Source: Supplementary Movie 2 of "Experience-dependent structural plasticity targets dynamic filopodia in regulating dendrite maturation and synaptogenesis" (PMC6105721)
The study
The authors film dendrites of ventral lateral neurons (LNvs), which receive input from the larval photoreceptors, in intact brain explants, and examine how dendrite behaviour relates to age, light experience, synapse formation and selected genes.

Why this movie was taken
It is part of the basic description of LNv dendrites and of the tip-tracking method. One LNv (soma and dendrites) from a larva 48 h after egg laying, reared in 12 h light:12 h dark (label LD), carries membrane-tagged CD8:GFP, shown in red; genotype probably hs-flp; pdf-Gal4; UAS-FRT-CD2-stop-FRT-CD8:GFP, as given for the companion movie. White spots mark branch tips; thin lines are their tracked paths, coloured by time (colour bar, blue early to red late). Single panel: two-photon maximum projections, drift-corrected and deconvolved, ten time points at 1 min per frame, played twice. The printed clock runs 0:00:00 to 0:00:09, one unit per 1-min frame. Scale bar 5 µm.

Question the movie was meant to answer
What do the individual branch tips across the dendritic arbor do over about ten minutes, and where and how far, if at all, do they move?

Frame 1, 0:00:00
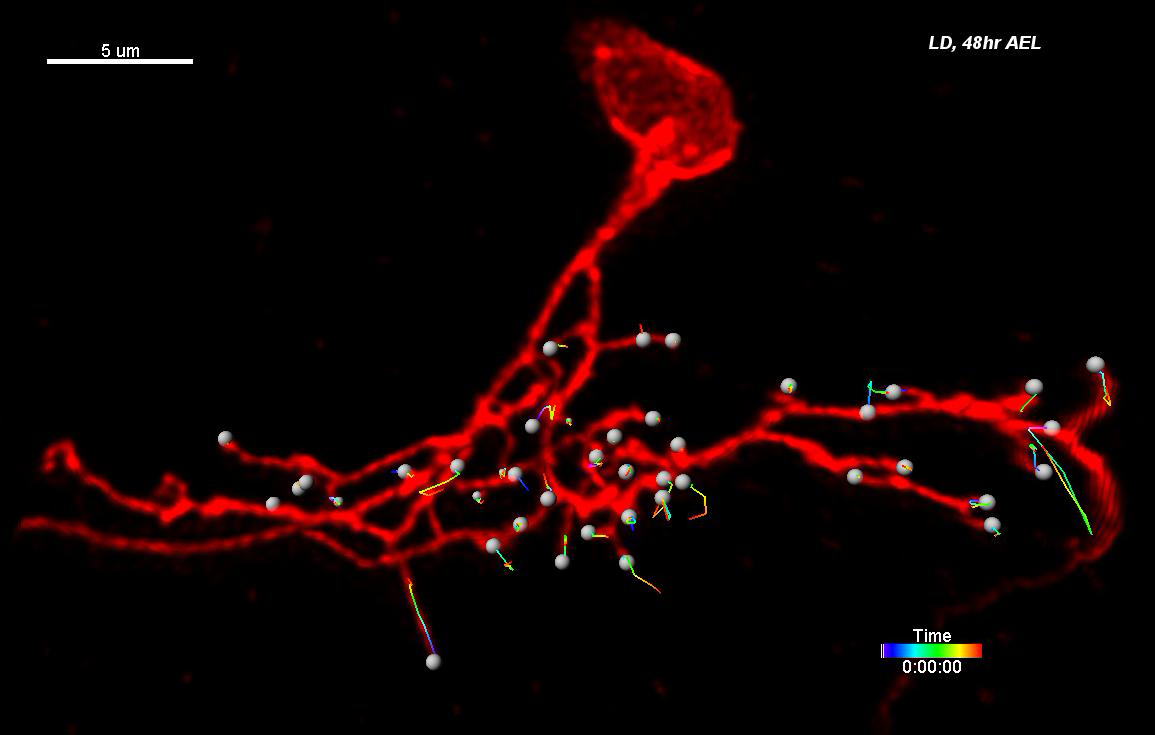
This is a single ventral lateral neuron, a clock neuron expressing PDF that receives input from the larval photoreceptors. Its soma sends one primary neurite into the neuropil, where it divides into a dendritic arbor. CD8:GFP marks the membrane, so it reports the neuron's shape, not its actin, synapses or activity. Larval PDF lateral neurons also send an axon on to the superior lateral protocerebrum (PMC5577918). Two processes leave the arbor here without a tracked tip, a smooth one running out past the opposite distal branches and a faint one curving away from the looped end; either could be the axon.

In other developing neurons, fine dendritic branches extend and retract by actin assembly and disassembly, sampling possible partners, and synaptic contact can stabilise some of them. This probably applies here, at an age when the arbor is still developing. The experiment asks which tips move, and how far, over about ten minutes.

At the start the neuron already has continuous main branches carrying many short terminal twigs, crowded near the arbor centre and sparser along the distal branches. One thin, filopodium-like twig projects about 3–4 µm from its parent. The tracks already show the whole recording: most are confined to a micron or less, while a few span several microns. That twig's path leads from its tip back toward its base, forecasting retraction. Motility therefore looks uneven among tips of the same cell.

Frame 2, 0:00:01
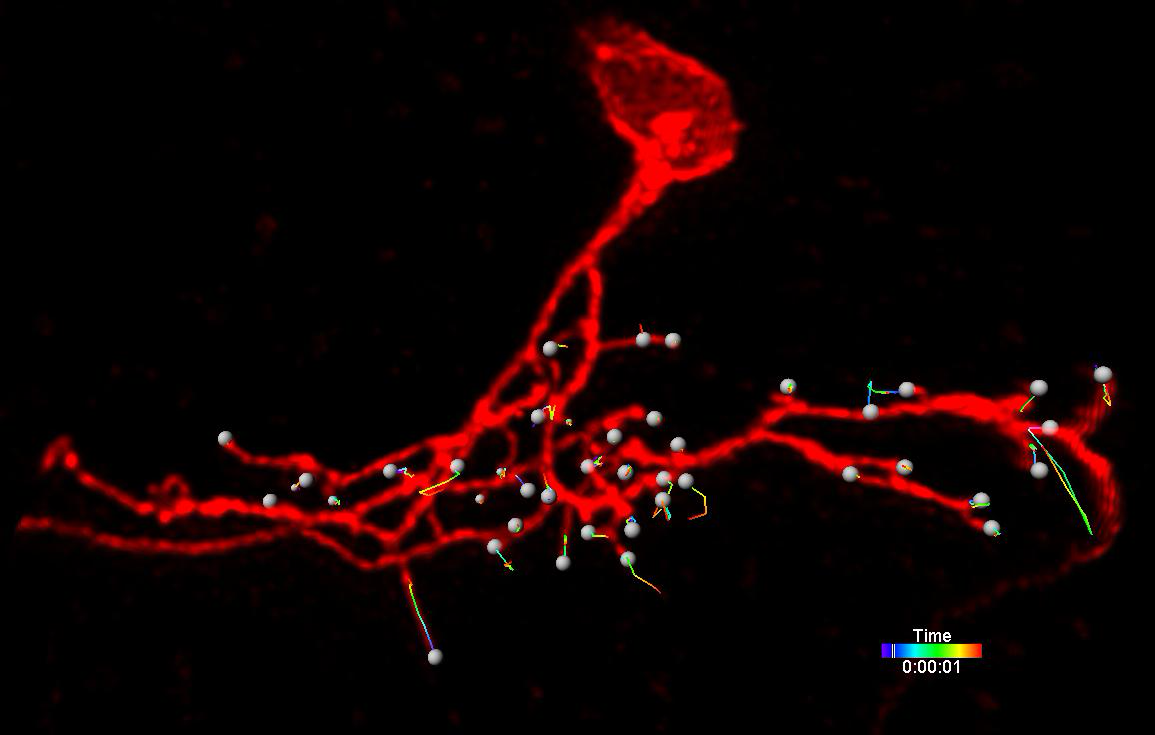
Over this first minute the neuron keeps its main branches in place while a minority of terminal tips shift by roughly 0.4–0.5 µm, so the remodelling is local to individual twigs. On the branch toward the looped end, a hooked twig that runs back alongside the branch shortens by about 0.4 µm, and the short stub at the loop's fork draws back by a similar amount. Along the opposite distal branch, a short spur instead lengthens by about 0.5 µm, away from its base. Neighbours barely move, including both tips on the side branch near the primary neurite. Because nearby tips differ, whole-tissue drift is a poor explanation; local actin turnover in each twig is more likely, though CD8:GFP cannot show it.

The long filopodium-like twig shortens by only about 0.2 µm, close to tracking error, so its forecast retraction has hardly begun. The still tips may be held by contacts or simply be between movements; one minute cannot distinguish these.

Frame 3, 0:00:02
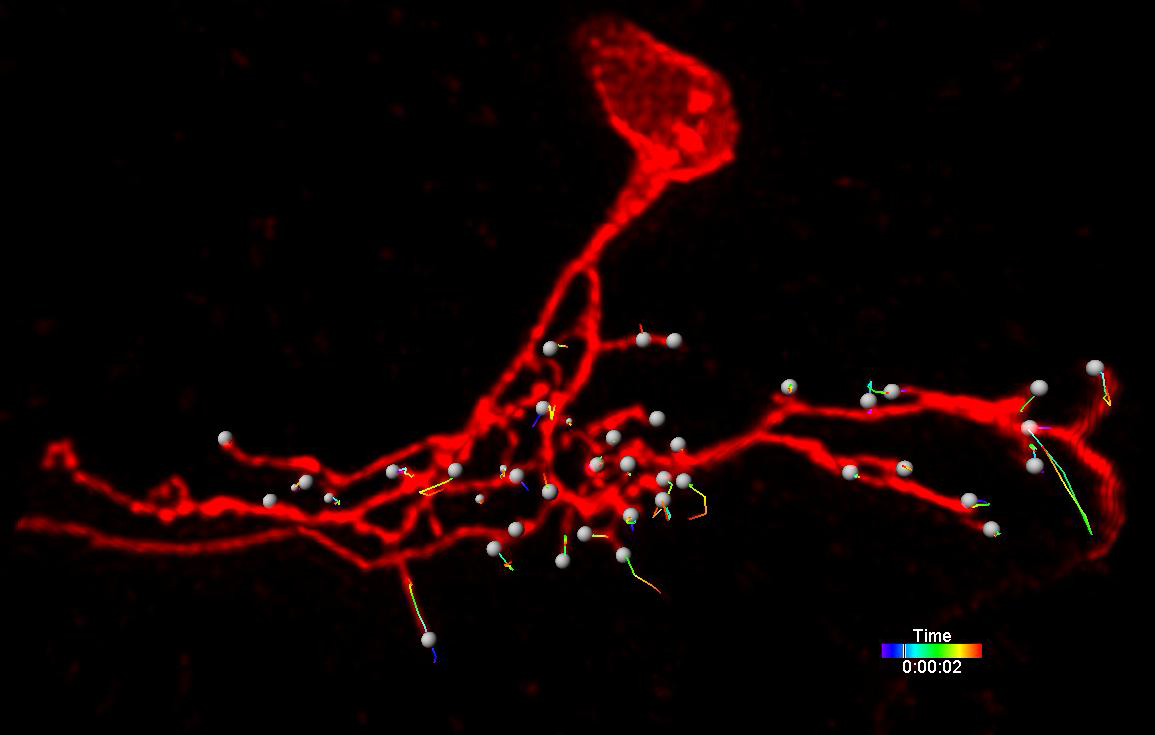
The long filopodium-like twig has now begun retracting in earnest. Its tip withdraws about 0.6 µm along its own shaft, against about 0.2 µm in the previous minute, while its base and parent branch hold still. Probably actin disassembly or rearward flow now outpaces assembly at the tip, but CD8:GFP shows only the membrane result.

Elsewhere the neuron mixes directions. On the branch toward the looped end, a small bud rises about 0.4 µm from the shaft, and the hooked twig that shortened a minute ago regrows by about 0.5 µm toward that bud. Another tip near the loop moves about 0.7 µm along the branch, and a tip on the lower fork draws back about 0.4 µm. One tip in the crowded centre also moves about 0.6 µm.

Both tips on the side branch near the primary neurite remain still for a second minute, as do several along the opposite distal branches. That persistence makes stable contacts more plausible but does not demonstrate them.

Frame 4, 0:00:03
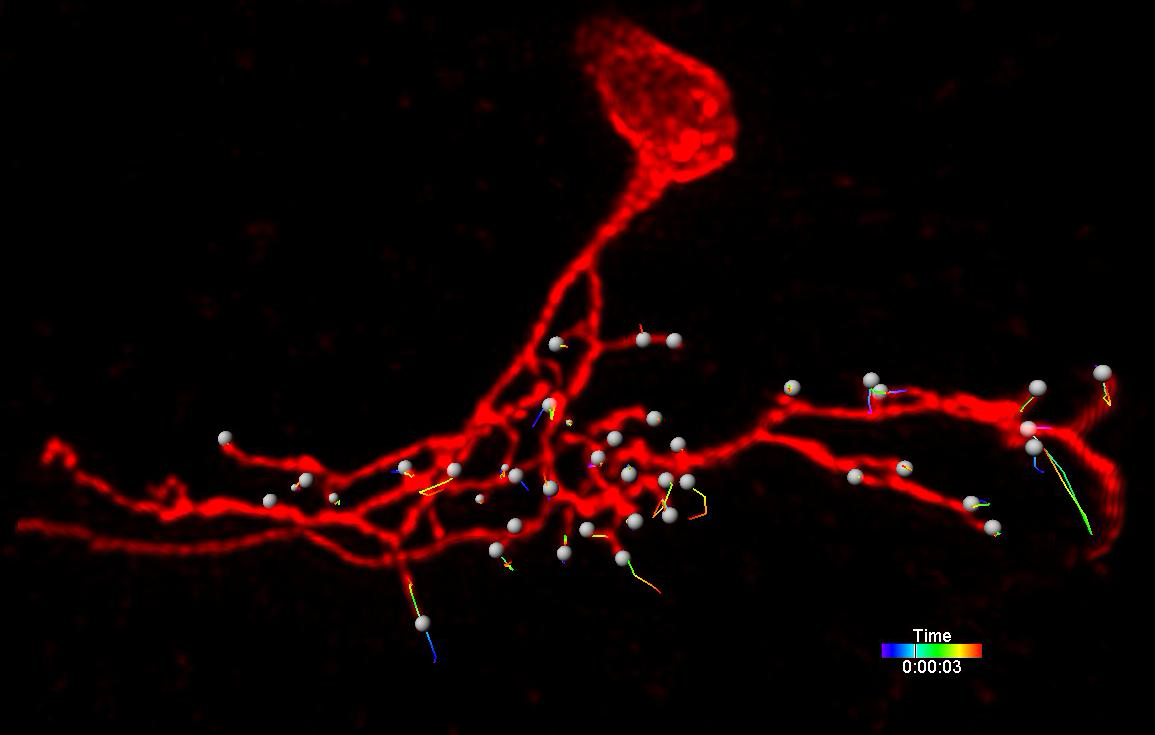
The long filopodium-like twig keeps retracting at a steady pace. Its tip withdraws about 0.6 µm more along the shaft, matching the previous minute, and it has now lost roughly 1.4 µm. The remaining shaft stays attached to a parent branch that does not move. Two similar steps favour sustained shortening over jitter, probably from continued net actin loss or rearward flow.

On the branch toward the looped end, the rising bud lengthens by about 0.7 µm into a short twig, while the hooked twig beside it extends about 0.4 µm further toward it, so the two tips now lie within about 0.5 µm of each other. Near the loop, a fine hanging twig retracts about 0.6 µm to a stub. One twig at the crowded centre's edge grows about 0.6 µm outward, and the spur on the opposite distal branch withdraws by about 0.5 µm.

The neuron thus extends and withdraws different twigs within the same minute, consistent with local control. The side-branch pair stays still for a third minute. The faint process beyond the loop dims along its whole length without shortening from an end, so it is probably leaving the imaged depth, not retracting.

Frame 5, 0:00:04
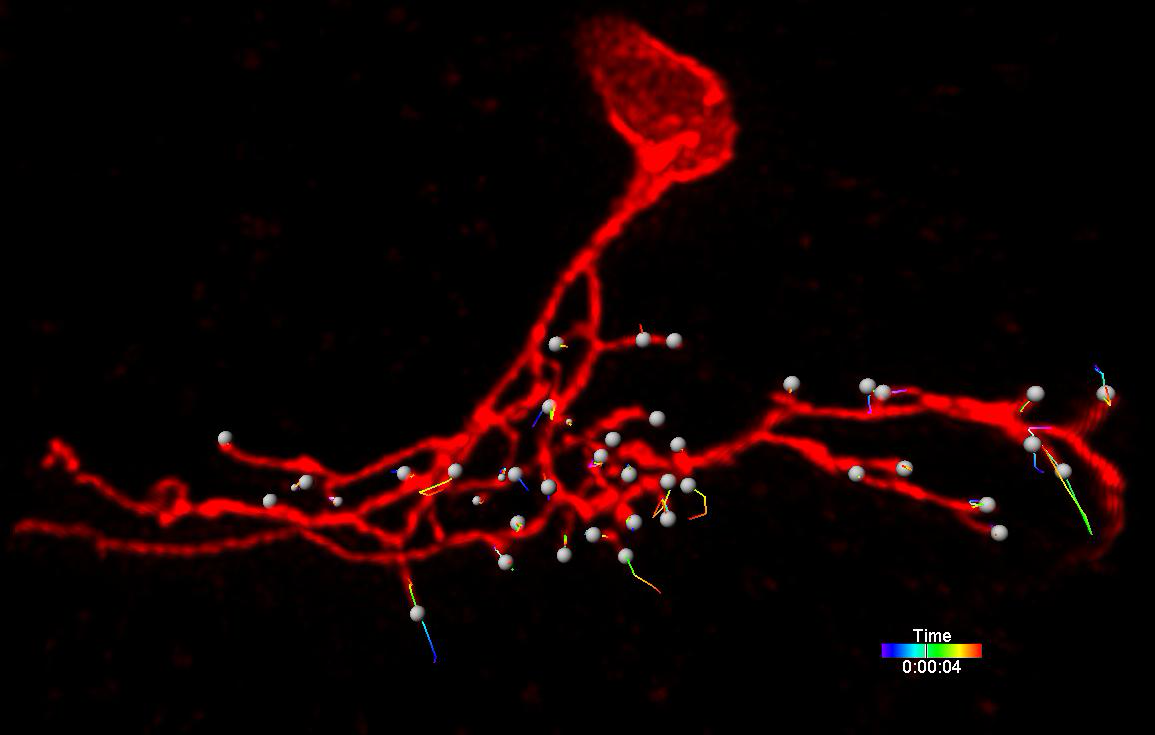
The neuron now sends out a new fine process near the looped end. A tip that lay on the branch shaft a minute ago stands about 2 µm away, with a faint membrane-labelled twig behind it. This is the fastest move so far and probably reflects a burst of actin polymerisation. The tip's earlier sideways steps on the shaft say little about outgrowth.

The short stub at the loop's fork withdraws about 0.7 µm toward its branch. On the lower fork, the tip that drew back earlier advances about 0.6 µm along its own line, so a single tip can reverse within minutes. On the upper branch, the rising twig slips back about 0.3 µm but stays within about 0.6 µm of the hooked twig's tip. Below the crowded centre, on the side toward the opposite branches, a tip that had been still buds out by about 0.5 µm.

The long filopodium-like twig keeps retracting, by about 0.4 µm, slightly slower than before, for a total near 1.8 µm. The side-branch pair and main branches hold still, so growth and loss remain confined to individual twigs.

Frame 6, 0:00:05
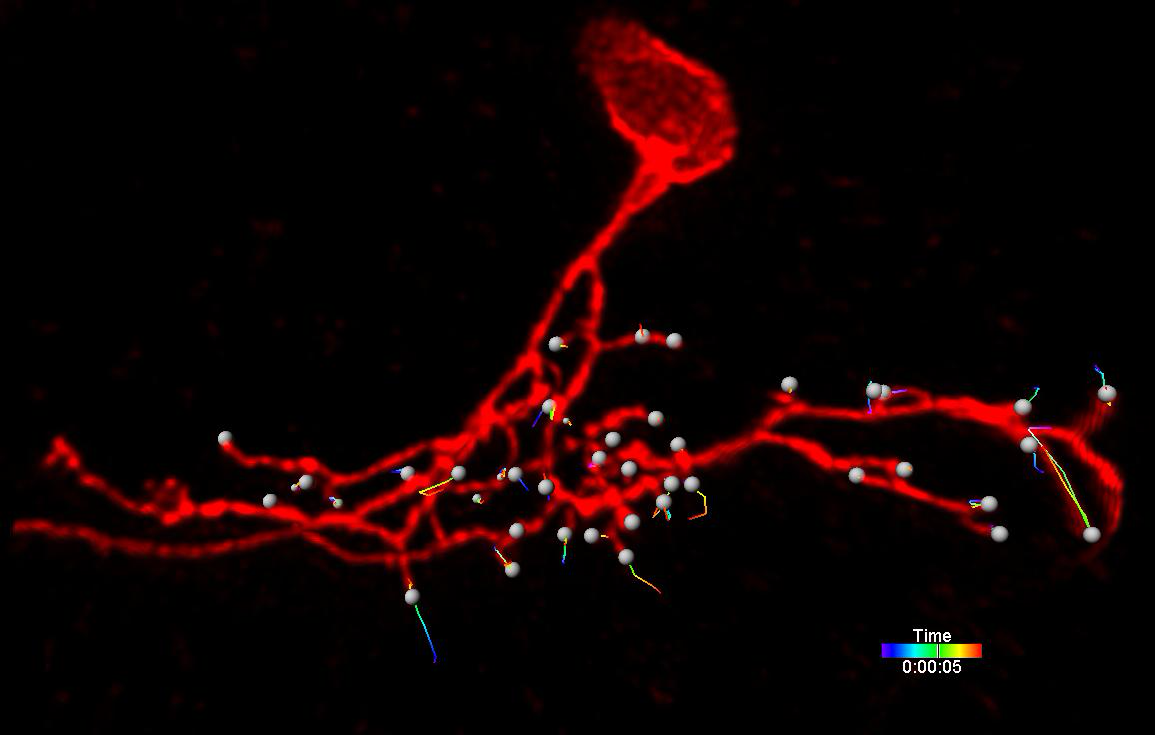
The neuron pushes its new process near the looped end further out. The tip advances roughly 2.4 µm more this minute, after about 2 µm in the last, trailing a thin, straight membrane-labelled shaft back to its parent. Rapid actin assembly is the likely driver. Here the tip ends beside the looped branch, but in the overlay-free companion projection of the same cell the shaft crosses that branch and passes beyond it, so the two probably lie at different depths and their closeness is no evidence of contact.

The long filopodium-like twig meanwhile retracts about 0.6 µm, for a total near 2.4 µm, so last minute's slowing was no pause. A second spur, just before the loop's fork, collapses by about 0.6 µm, while the stub at the fork holds. On the upper branch, the rising twig and the hooked twig now overlap at their tips. Below the crowded centre, a twig shortens by about 0.7 µm, while the one that budded last minute lengthens by about 0.4 µm.

The side-branch pair stays essentially still for a fifth minute. Main branches also hold, so the arbor's framework persists while selected twigs grow or withdraw.

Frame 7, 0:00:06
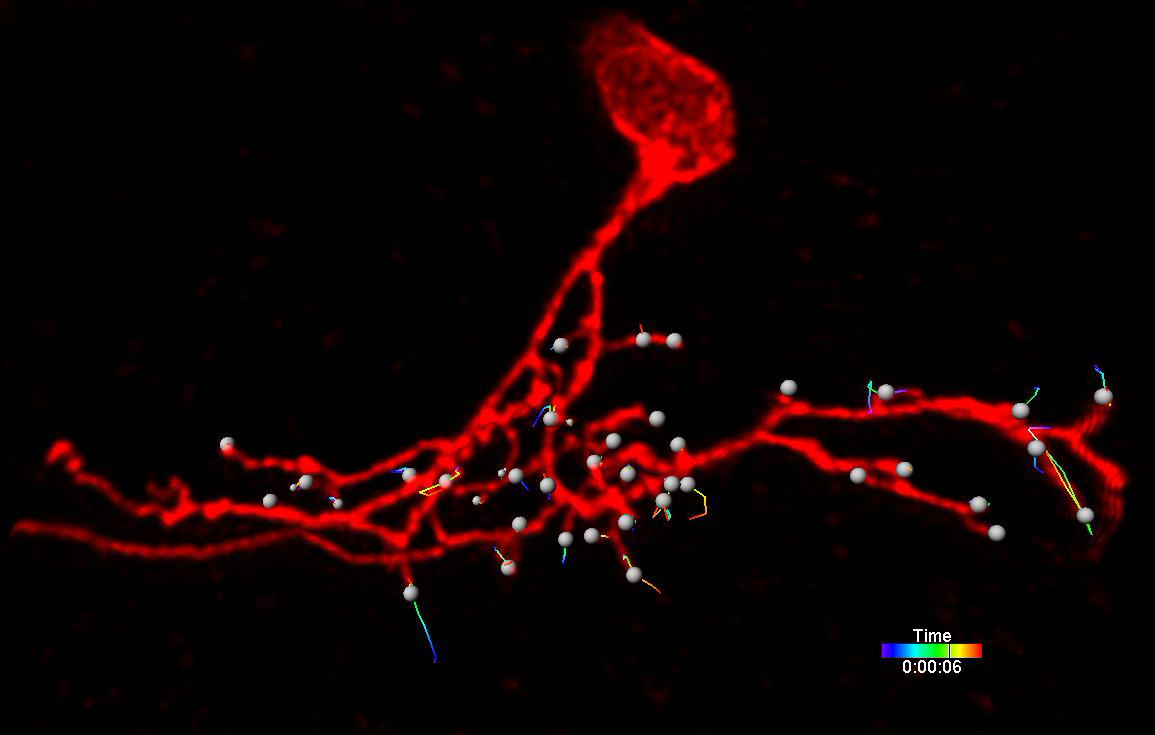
The neuron's new process near the looped end has switched from growth to withdrawal. Its tip pulls back about 0.7 µm along its outgoing path, after advancing more than 4 µm in two minutes, and its labelled shaft shortens with it. If that long excursion had met a partner, it was not held in place; probably actin assembly stalled and disassembly or rearward flow took over.

The long filopodium-like twig almost stops, losing only about 0.1 µm and leaving a short stub on its unmoved parent. Below the crowded centre, another twig lengthens about 0.7 µm, with labelled membrane reaching its tip. The lower-fork tip reverses again, drawing back about 0.4 µm. On the upper branch, the rising and hooked twigs no longer show separate tips: one spot remains and their membranes form a closed ring with the parent. They may have met, or may only overlap in projection.

Direction therefore appears to be reset twig by twig, within about a minute. The side-branch pair stays still.

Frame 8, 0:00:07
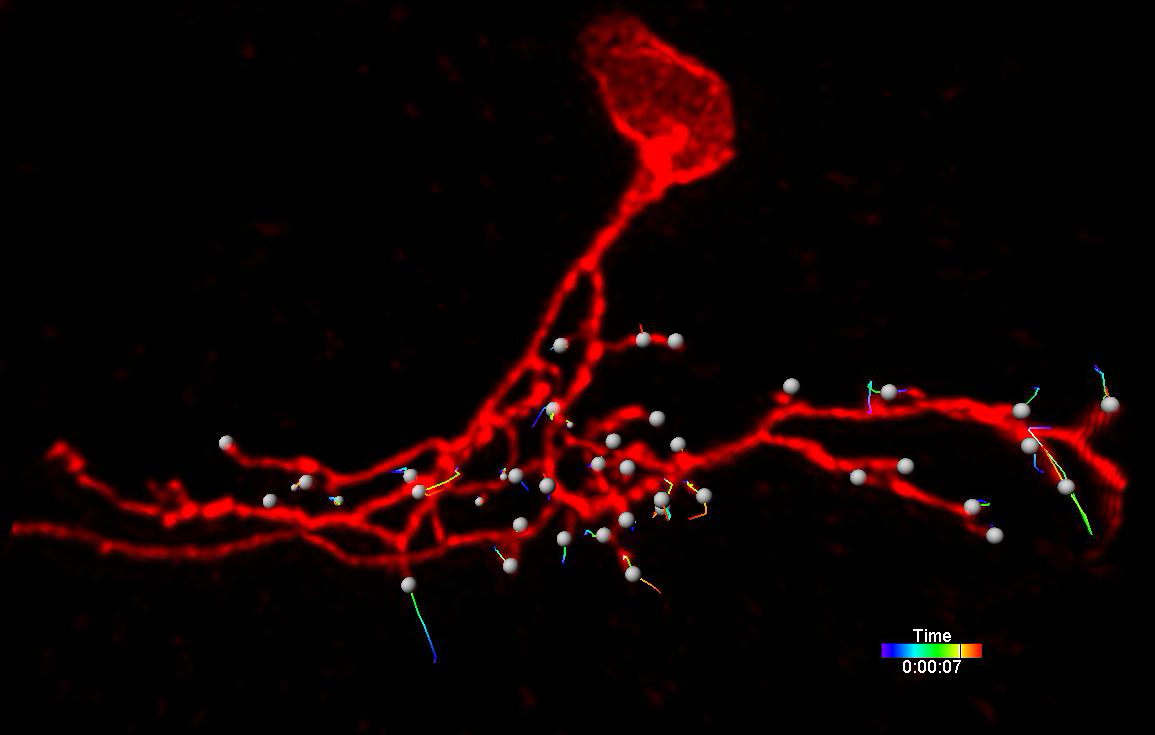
The neuron is now withdrawing its new process near the looped end faster. The tip pulls back about 1.2 µm along its outgoing path, after about 0.7 µm last minute, so nearly half of the excursion is gone. The labelled shaft shortens along the same line, so this is one process shrinking, probably by net actin disassembly or rearward flow, and a stable contact at its far end is unlikely.

The long filopodium-like twig resumes retracting, by about 0.3 µm, so last minute's near-stop was only a pause. At the edge of the crowded centre nearest the looped end, the neuron sprouts two fine twigs, with tips moving about 0.6–0.7 µm outward. On the centre's soma-distal left side, another tip shifts about 1 µm along a main branch; overlap in projection hides whether that is growth, withdrawal or sliding. The twig below the centre that lengthened last minute holds its new length.

The side-branch pair and main branches remain still, so a stable framework continues to carry mobile twigs.

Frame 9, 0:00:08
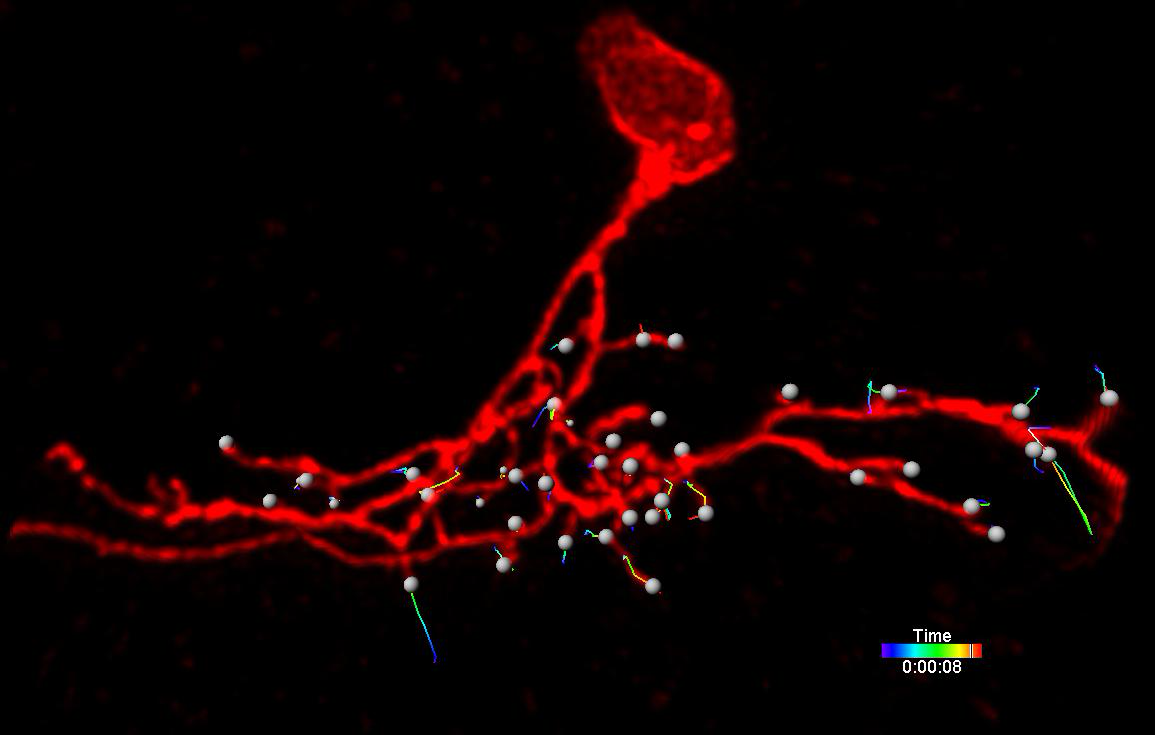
The neuron keeps withdrawing its new process near the looped end. The tip pulls back about 1.2 µm more along its outgoing path, matching last minute, so roughly 70% of the excursion is gone within three minutes of its peak. Sustained net actin loss or rearward flow probably drives this, and it makes the outgrowth look like a transient probe.

Below the crowded centre, the twig that paused last minute extends again, by about 0.8 µm along its earlier heading, with labelled membrane behind the tip. Its growth therefore comes in steps, as the long filopodium-like twig's retraction did; that twig now holds as a short stub. At the centre's edge, the two fine twigs that sprouted last minute lengthen further, one by about 0.6 µm in a curve and the other by about 0.3 µm. New growth at this edge thus starts while the process near the loop is being lost.

The side-branch pair stays still for an eighth minute. Main branches also hold, so long-lived quiet and rapid turnover coexist in one arbor.

